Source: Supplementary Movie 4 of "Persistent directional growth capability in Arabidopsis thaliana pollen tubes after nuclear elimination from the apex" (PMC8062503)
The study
The authors combine wit1 wit2 mutations (loss of two nuclear envelope proteins involved in moving the vegetative nucleus) with a dominant callose synthase expressed only in sperm cells (pHTR10:cals3m), and ask how the position of the nuclei relates to pollen-tube growth and guidance.

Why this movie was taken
It is a fluorescence loss in photobleaching test on in vitro-germinated tubes from such plants. Blue is mTurquoise2 (pLAT52), free in the vegetative cell cytosol; red/magenta is the nuclear marker H2B-tdTomato, genetically linked to cals3m; grey is presumably transmitted light. Two clips play one after the other, labelled "Before callose plug formation" and "After callose plug formation" (callose plugs are cell wall structures made inside the tube). Labels give "Prebleach" or the postbleach round. The apical half of the tube is bleached with a 405 nm laser in 10 rounds, 10 scans per round, about 2 h or more after germination. Frame interval not stated. Scale bar 20 µm.

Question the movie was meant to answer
How does the cytosolic signal in different parts of the tube change during repeated bleaching of the apical half, in each of the two clips?

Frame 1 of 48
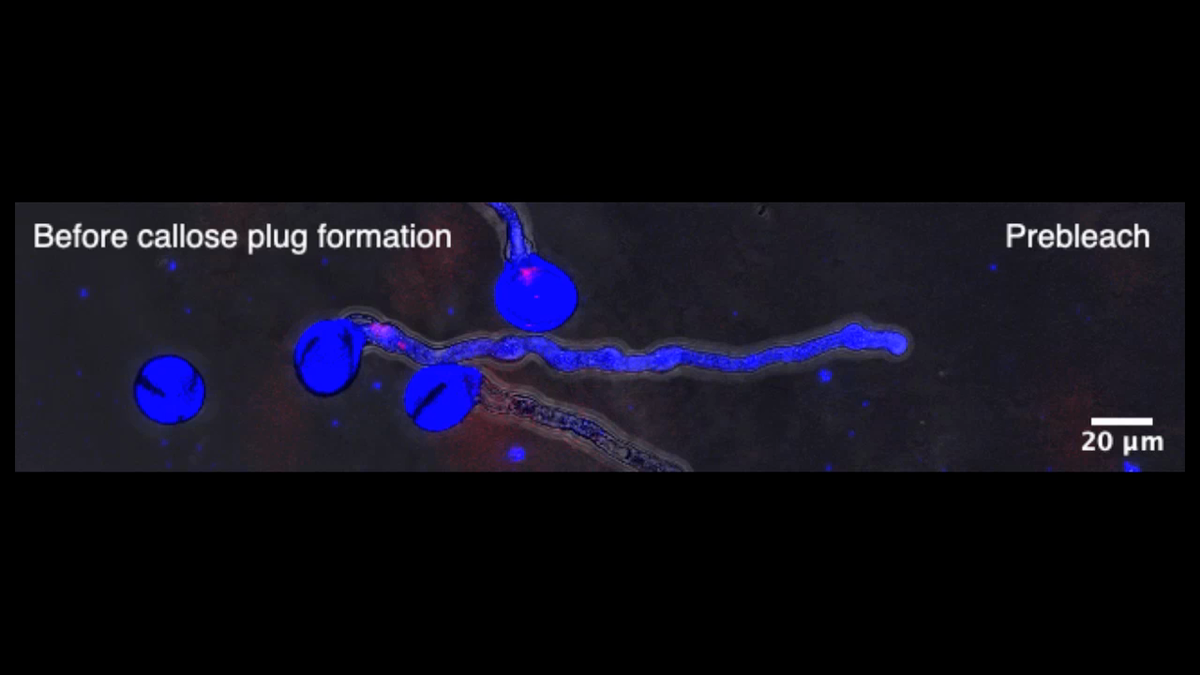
The vegetative cell of the pollen grain has grown a long tube by tip extension, and its cytosol still appears to run as one compartment from grain to apex. Free mTurquoise2 fills the tube for roughly 180 µm, with no dark gap or cross-wall visible along it. Normally the vegetative nucleus and the two sperm cells travel forward together behind the tip as a male germ unit, while callose plugs later seal off the older tube and keep living cytoplasm near the apex. Here the H2B-tdTomato signals lie in the tube's base, just outside the grain, far behind the tip. That fits a transport defect from losing WIT1/WIT2 combined with sperm-expressed cals3m, although this frame does not show which nuclei these are.

The experiment asks whether the cytosol is continuous. If mTurquoise2 diffuses or streams freely, bleaching the apical half should also drain signal from the basal half; a sealing plug should protect it. The neighbouring grains can serve as unbleached references, though their strong signal looks saturated and may include wall autofluorescence, so modest losses there could be hidden. The adjacent tube with little mTurquoise2 and granular contents has probably lost its cytoplasm or died.

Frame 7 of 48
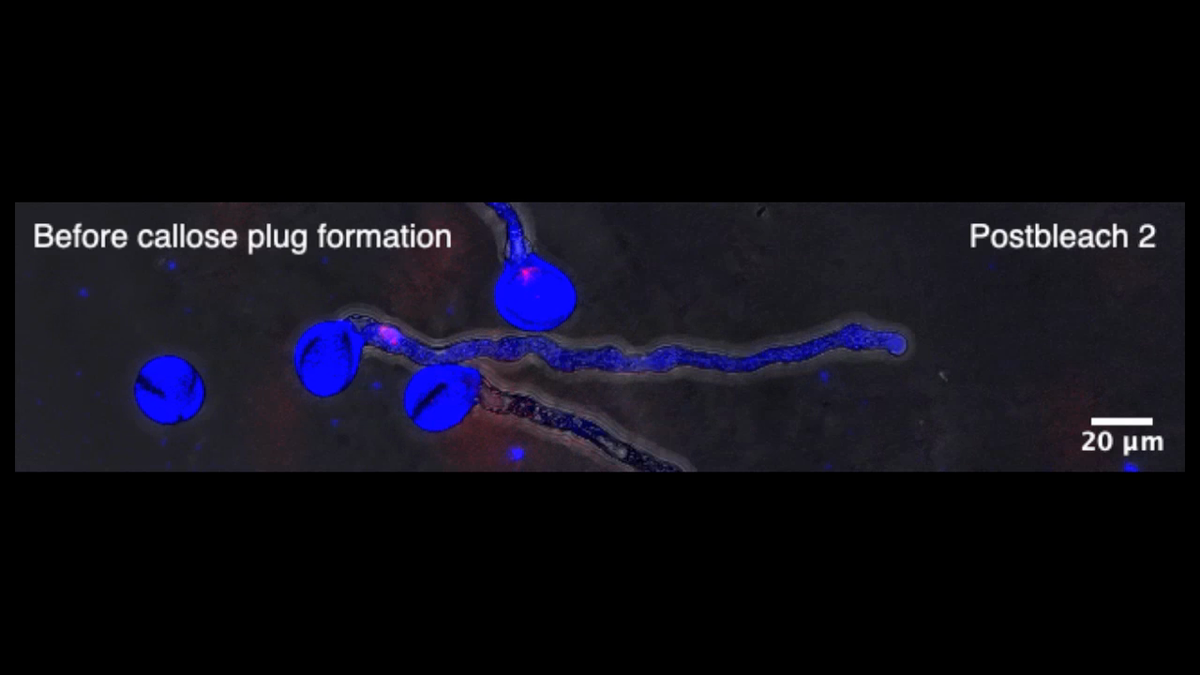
The vegetative cytosol is behaving as one connected but unevenly mixed compartment. After two bleaching rounds on the apical half, mTurquoise2 has fallen by about 40% there and nearly as much through most of the basal half, stepping down at each round with no sharp boundary. The loss shrinks toward the grain: about 20% some 15–45 µm from it and only about 5% next to it. Unbleached protein probably diffuses and streams into the apical half and is destroyed there, while bleached molecules mix back; the stretch beside the grain would lag because it is farthest away and closest to the grain's reserve. Bleaching light reaching past the apical half could add to the basal loss. General imaging loss is small, since the tube of a neighbouring grain has barely dimmed.

The H2B-tdTomato signals are mobile. A smaller one about 9 µm tipward of a larger one moves grainward while the larger one shifts about 3 µm tipward, so they come together in the base, which suggests moving cytoplasm around them. The tip has not visibly advanced.

The adjacent tube's contents look different mainly when the focus changes across the field, so this gives no good evidence that it is alive.

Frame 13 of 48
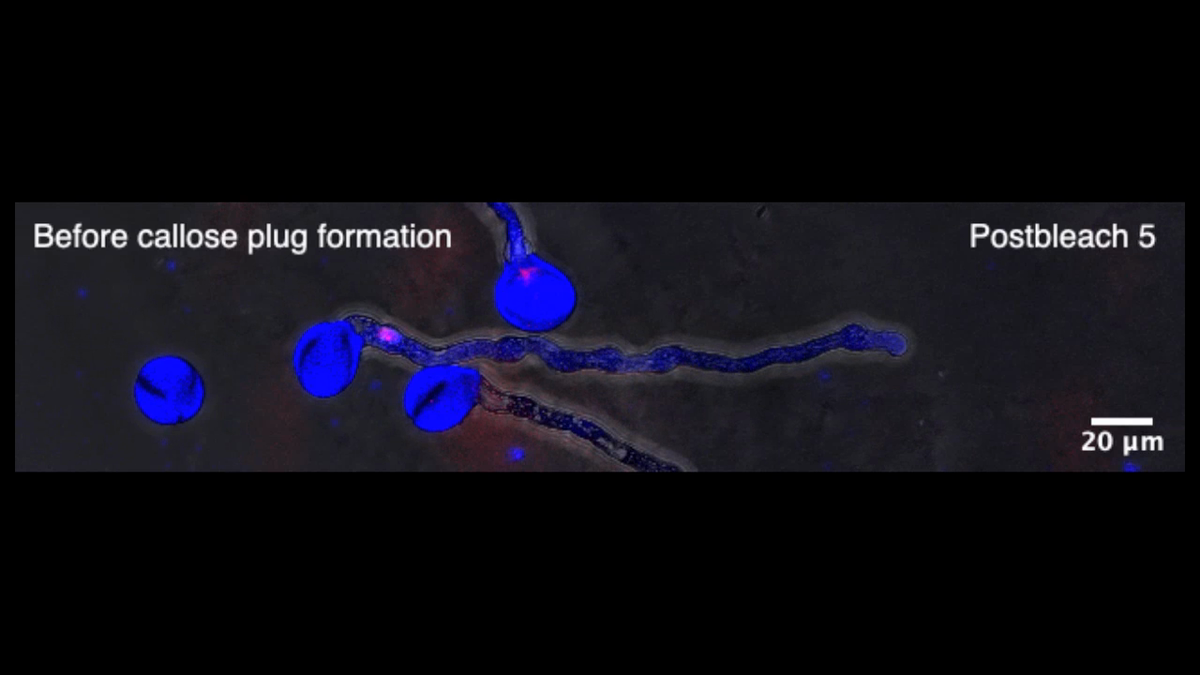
The vegetative cytosol keeps losing mTurquoise2 as one graded pool. Through rounds 3 to 5 the bleached apical half falls to about 40% of its starting signal and most of the basal half to about 50%, while the cytosol beside the grain still holds about three quarters, with no sharp step between them. That still fits an unplugged tube in which unbleached protein moves apically while bleached protein mixes back by diffusion, probably helped by streaming.

Within each round, signal recovers by roughly 10% from the middle of the basal half to the tip before the next drop, while the stretch nearest the grain keeps falling slightly. Specks outside the tube do not recover in step over these rounds, so resupply from the grain end is the likelier cause, although reversible fluorophore bleaching cannot be excluded. The neighbouring grain's own tube loses only about 5%, so general bleaching is a small part of the loss.

The tip does not visibly advance, so growth is paused or too slow to detect, and light damage from the 405 nm laser is possible. The H2B-tdTomato-marked nuclei draw slightly closer together but stay at the same place in the base as the cytosol is depleted.

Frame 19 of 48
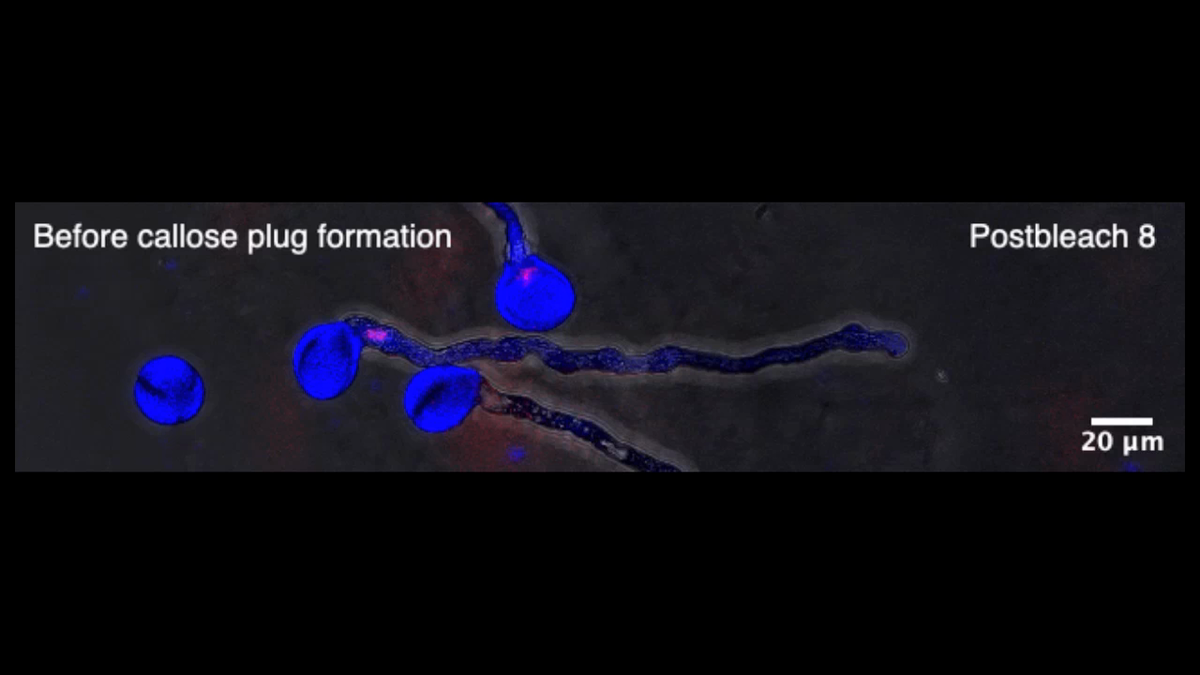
The vegetative cell's cytosol keeps draining as one pool: mTurquoise2 fades slowly in both halves through rounds 6 and 7, then drops more sharply at round 8, still without a lasting step that would mark a plug. The round 8 drop should not be read as pure exchange, because specks outside the tube dim and the neighbouring grains become patchier at the same moment, and part of it reverses in the next frame, so a focus shift or general change in signal contributes.

The H2B-tdTomato-marked nuclear material now begins to travel. It creeps steadily about 3.5 µm toward the grain while the grain and tube wall stay put, and it stretches into a more elongated, lobed patch. Streaming or actomyosin forces probably carry it, now poorly coupled to forward transport; in normal Arabidopsis tubes, actomyosin-driven streaming likewise moves the vegetative nucleus back and forth [PMC11211427]. Rotation, or nuclei separating in the focal plane, could explain the lobes. Such motion suggests that the basal cytoplasm is still mobile. The tip again shows no advance.

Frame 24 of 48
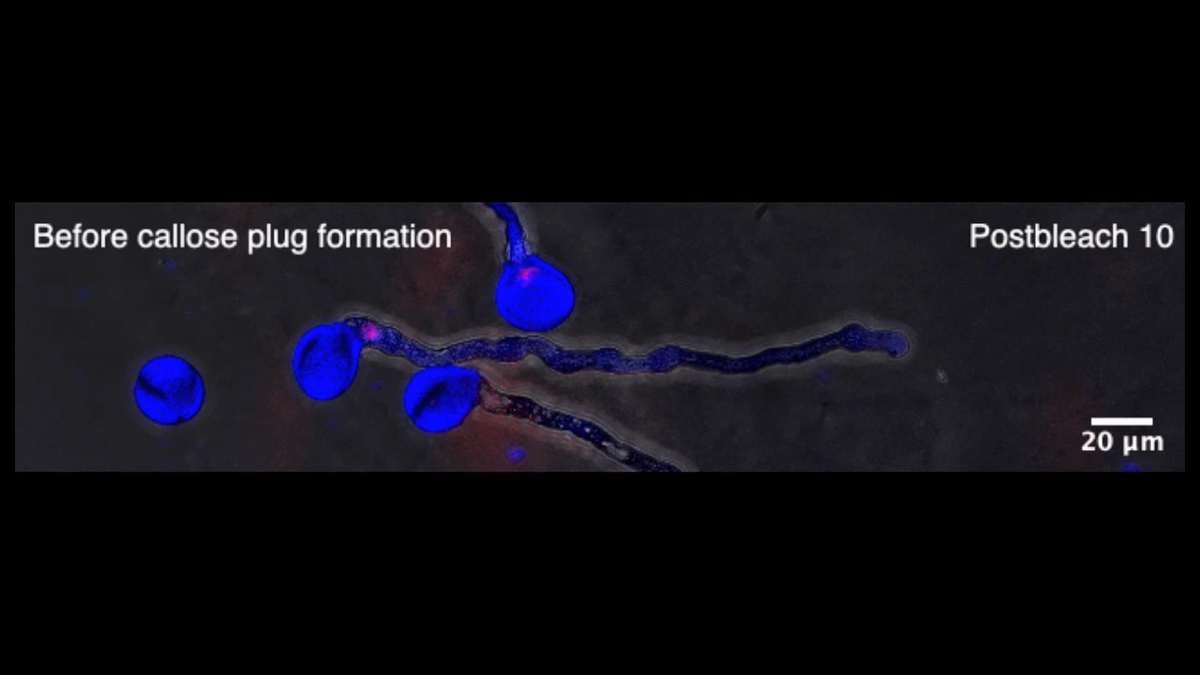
By rounds 9 and 10 the vegetative cytosol has lost most of its mTurquoise2, but unevenly. The bleached apical half keeps little more than 20% of its starting signal, the middle of the tube about 30–35%, and the first stretch out of the grain about half, in a smooth gradient with no boundary that marks a plug. Losses per round are now small. A gradient falling away from the grain is what continuous cytosol should form when protein drains toward a bleached zone and the grain partly refills the base. The grain's contribution cannot be measured: its signal was saturated at first and falls no more than that of neighbouring grains.

The H2B-tdTomato-marked nuclear material moves another 2 µm or so toward the grain and becomes compact again, so the earlier stretching was transient, probably rotation or nuclei shifting relative to one another. The cytoplasm around it therefore still seems mobile, while the tip does not advance.

With its tenth round complete, this tube supports a continuous cytosol. General bleaching explains only part of the loss, because a neighbouring grain's tube still keeps about 85–90% of its signal; a plugged tube whose base stays bright under the same exposure would strengthen the case.

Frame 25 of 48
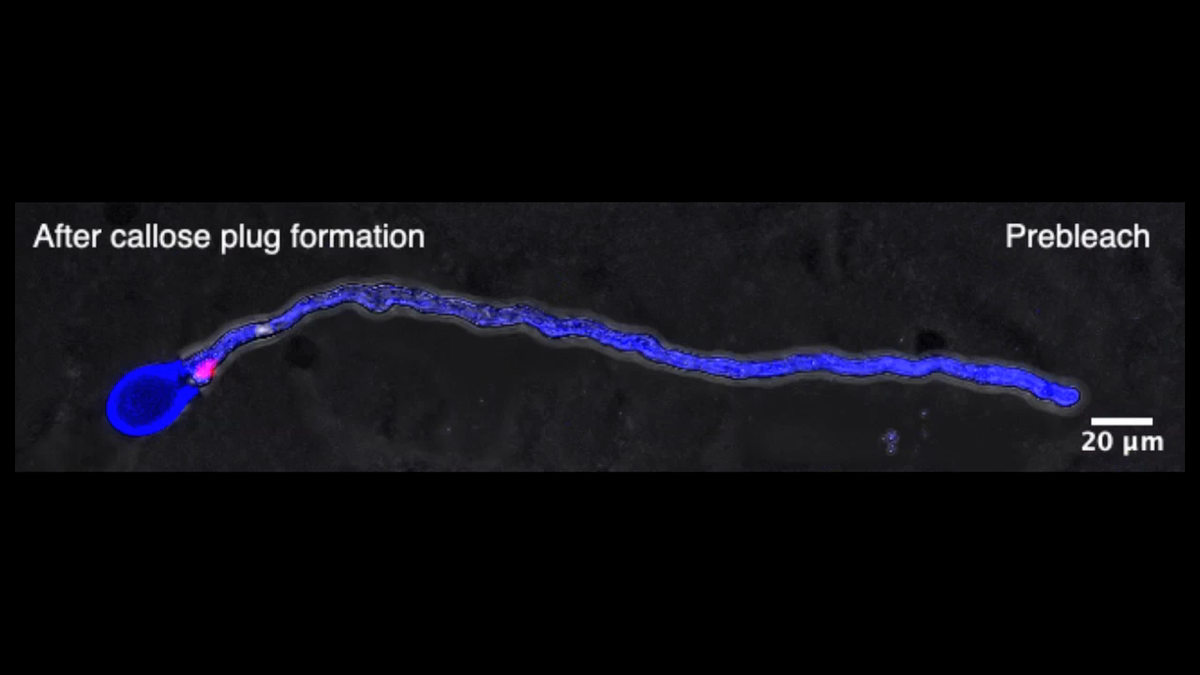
This is a different vegetative cell, not the first tube at a later time. It has extended much further, roughly 300 µm from grain to tip, which fits an older tube that has had time to lay down callose plugs. Its mTurquoise2 is bright and fairly even toward the apex. Nearer the grain it runs in streaks around weaker patches, probably because vacuoles exclude the cytosol there, as commonly happens in the older parts of pollen tubes.

The H2B-tdTomato-marked nuclear material again sits just outside the grain, so this tip has grown far without it. About 30 µm along the tube from the grain, a pale spot coincides with weak mTurquoise2. This could be the plug, but callose is not labelled and a vacuole or granule could look similar. If it is the plug, it would strand the nuclei on the grain side. Bleaching should then drain the cytosol only as far as the plug and spare the mTurquoise2 behind it.

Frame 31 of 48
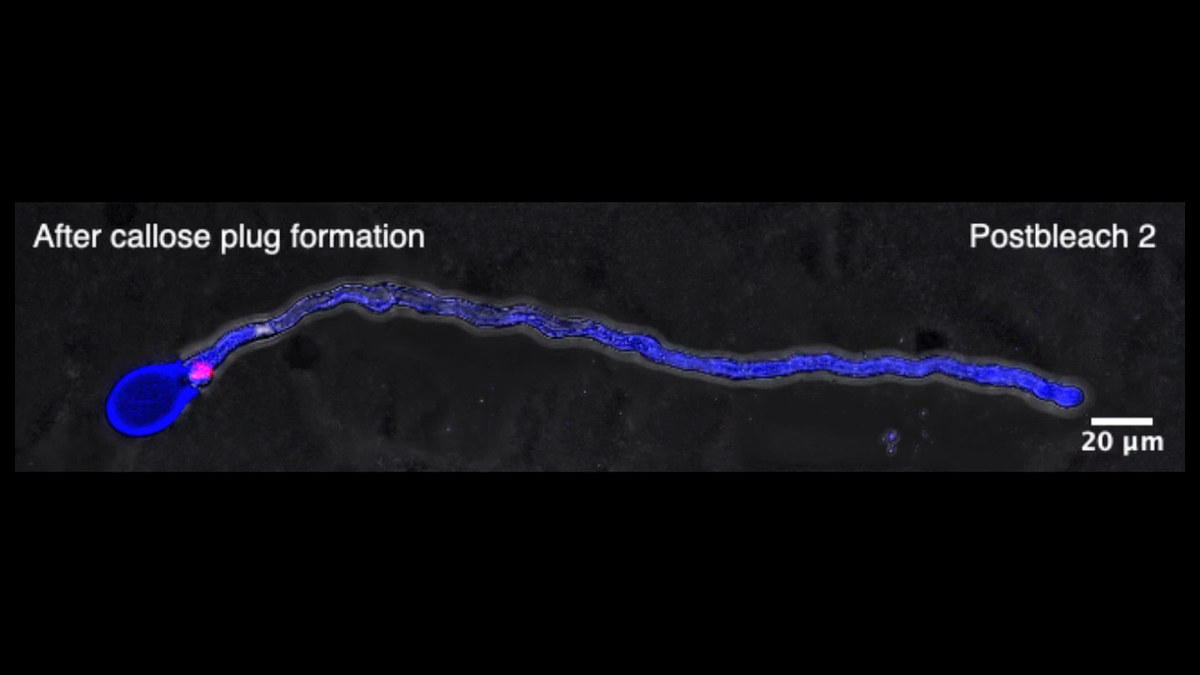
The vegetative cytosol is starting to behave as two compartments that meet at the pale spot. Over rounds 1 and 2, mTurquoise2 falls by about 17% in the bleached apical half and by about 20% in the vacuole-streaked middle of the tube, which probably exchanges protein with it, while the short segment between the spot and the nuclei does not dim at all. The step at the spot is not all bleaching, however. The 20–30 µm just tipward of it were filled with bright cytosol at first and lost about a third of their signal before the laser fired, probably as vacuoles streamed in and displaced cytosol.

The steady segment still supports the idea that the spot is a callose plug, and general imaging bleaching fits poorly. The segment is also farthest from the laser, though, and in the first tube the cytosol beside the grain had lost only about 5–20% by round 2, so slow exchange could still delay its loss; later rounds should tell.

The H2B-tdTomato-marked nuclear material rounds up and shifts about 1.5 µm toward the grain, remaining on the grain side. The vacuolar streaks rearrange, showing mobile cytoplasm beyond the spot. The tip may advance by 1–2 µm, too little to establish growth.

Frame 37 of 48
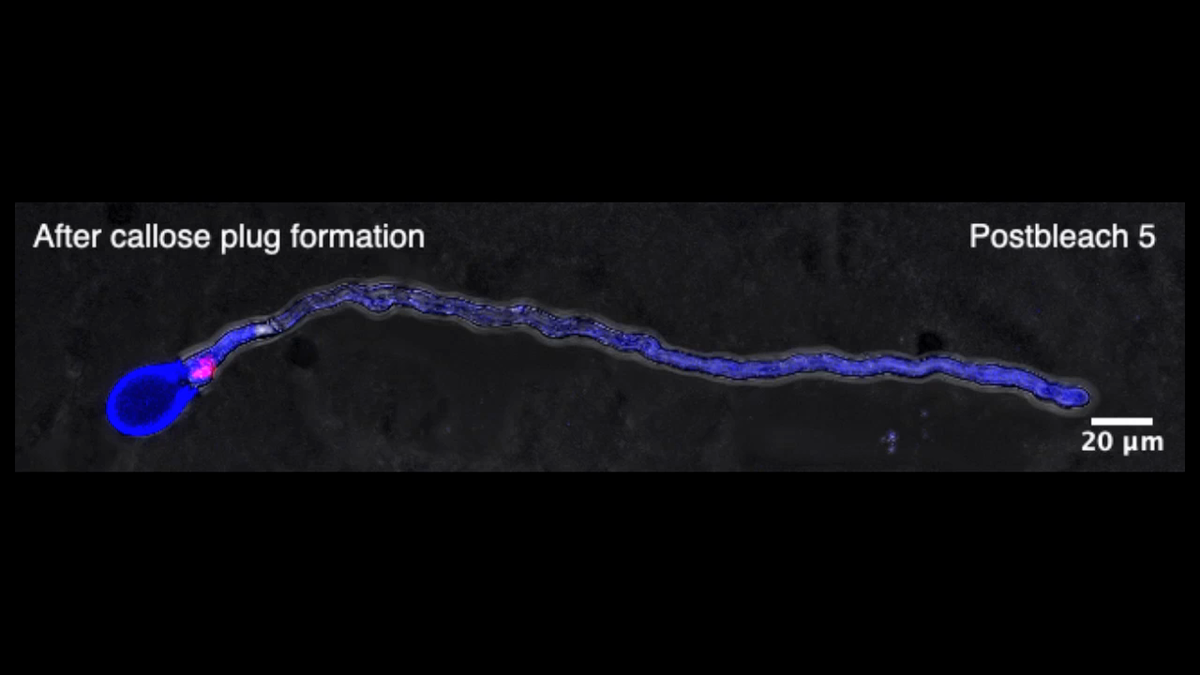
The plug now appears to split the vegetative cell into two cytosolic compartments. Through rounds 3 to 5, mTurquoise2 falls to about 60% of its starting level in the bleached apical half and to a similar or lower level in the unbleached stretch behind it, while the short segment between the pale spot and the nuclei stays at its full starting brightness. Distance from the laser no longer explains this well, since cytosol just tipward of the spot, almost as far away, keeps fading; even its brightest streaks dim, so vacuoles alone do not account for it. The spot also holds its place while the vacuolar streaks beyond it rearrange, as a wall-anchored callose plug should. High signal in the segment could still mask a small loss or leak.

Much of the vacuolated stretch was only about half as bright as the apical half before bleaching, probably because vacuoles leave thin cytosol there, and it has kept roughly that ratio. The tipward cytosol therefore seems to mix well enough to drain as one pool.

The H2B-tdTomato-marked nuclear material becomes slightly lobed but remains grainward. The tip edges forward roughly another 2 µm while the shank stays put, which suggests slow growth without nuclei in the tipward compartment.

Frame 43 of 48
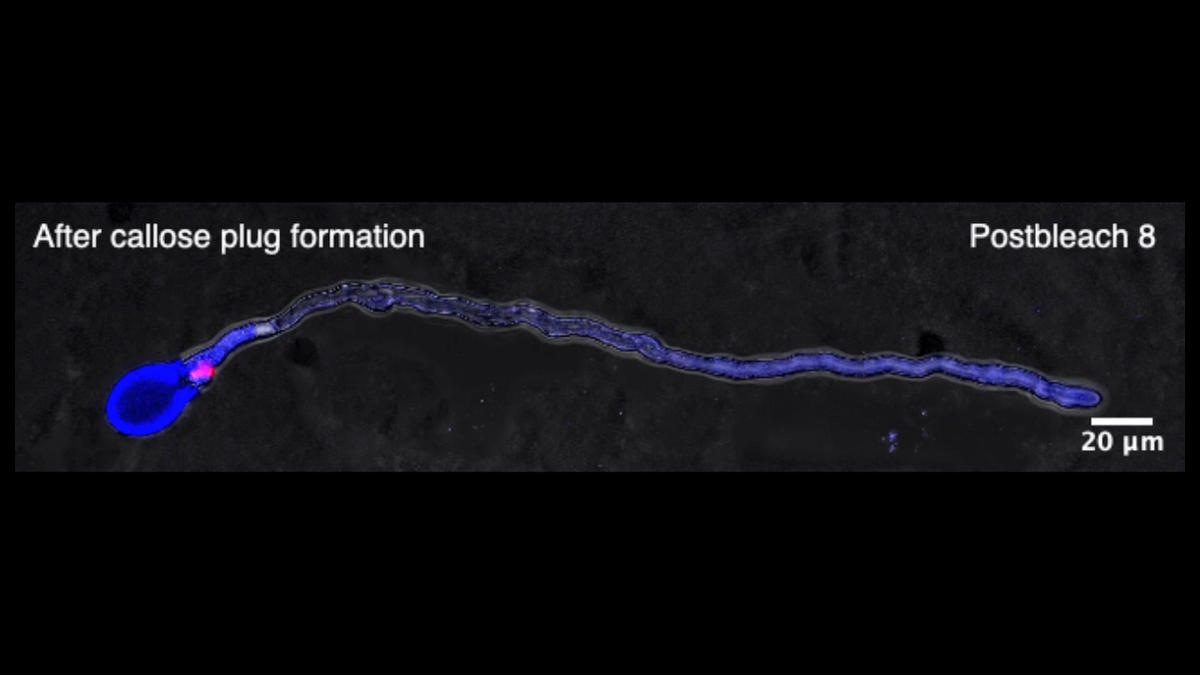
The vegetative cell keeps extending its tip while the cytosol behind it is drained. Through rounds 6 to 8 the apex advances in small, steady steps, about 4 µm in all, roughly twice as fast per frame as over the previous three rounds, while the shank and pale spot stay put. This makes the slow growth suspected earlier much more convincing. The tipward compartment must still hold turgor and deliver wall material, so its mTurquoise2 loss is unlikely to reflect cell death or leakage. It grows with no visible H2B-tdTomato-marked nuclei, probably using RNAs, proteins and organelles already present.

mTurquoise2 fades further along the whole tipward tube, to just under half its starting level in the bleached half. The vacuolated stretch is now nearly empty apart from thin streaks and a pocket of cytosol in a bulge, and slight rearrangement there suggests remaining motility.

The segment behind the spot keeps its starting brightness, within a few percent, through round 8. That supports a sealing plug and also shows that imaging alone bleaches little here. The nuclear material beside the grain changes shape slightly without passing the spot.

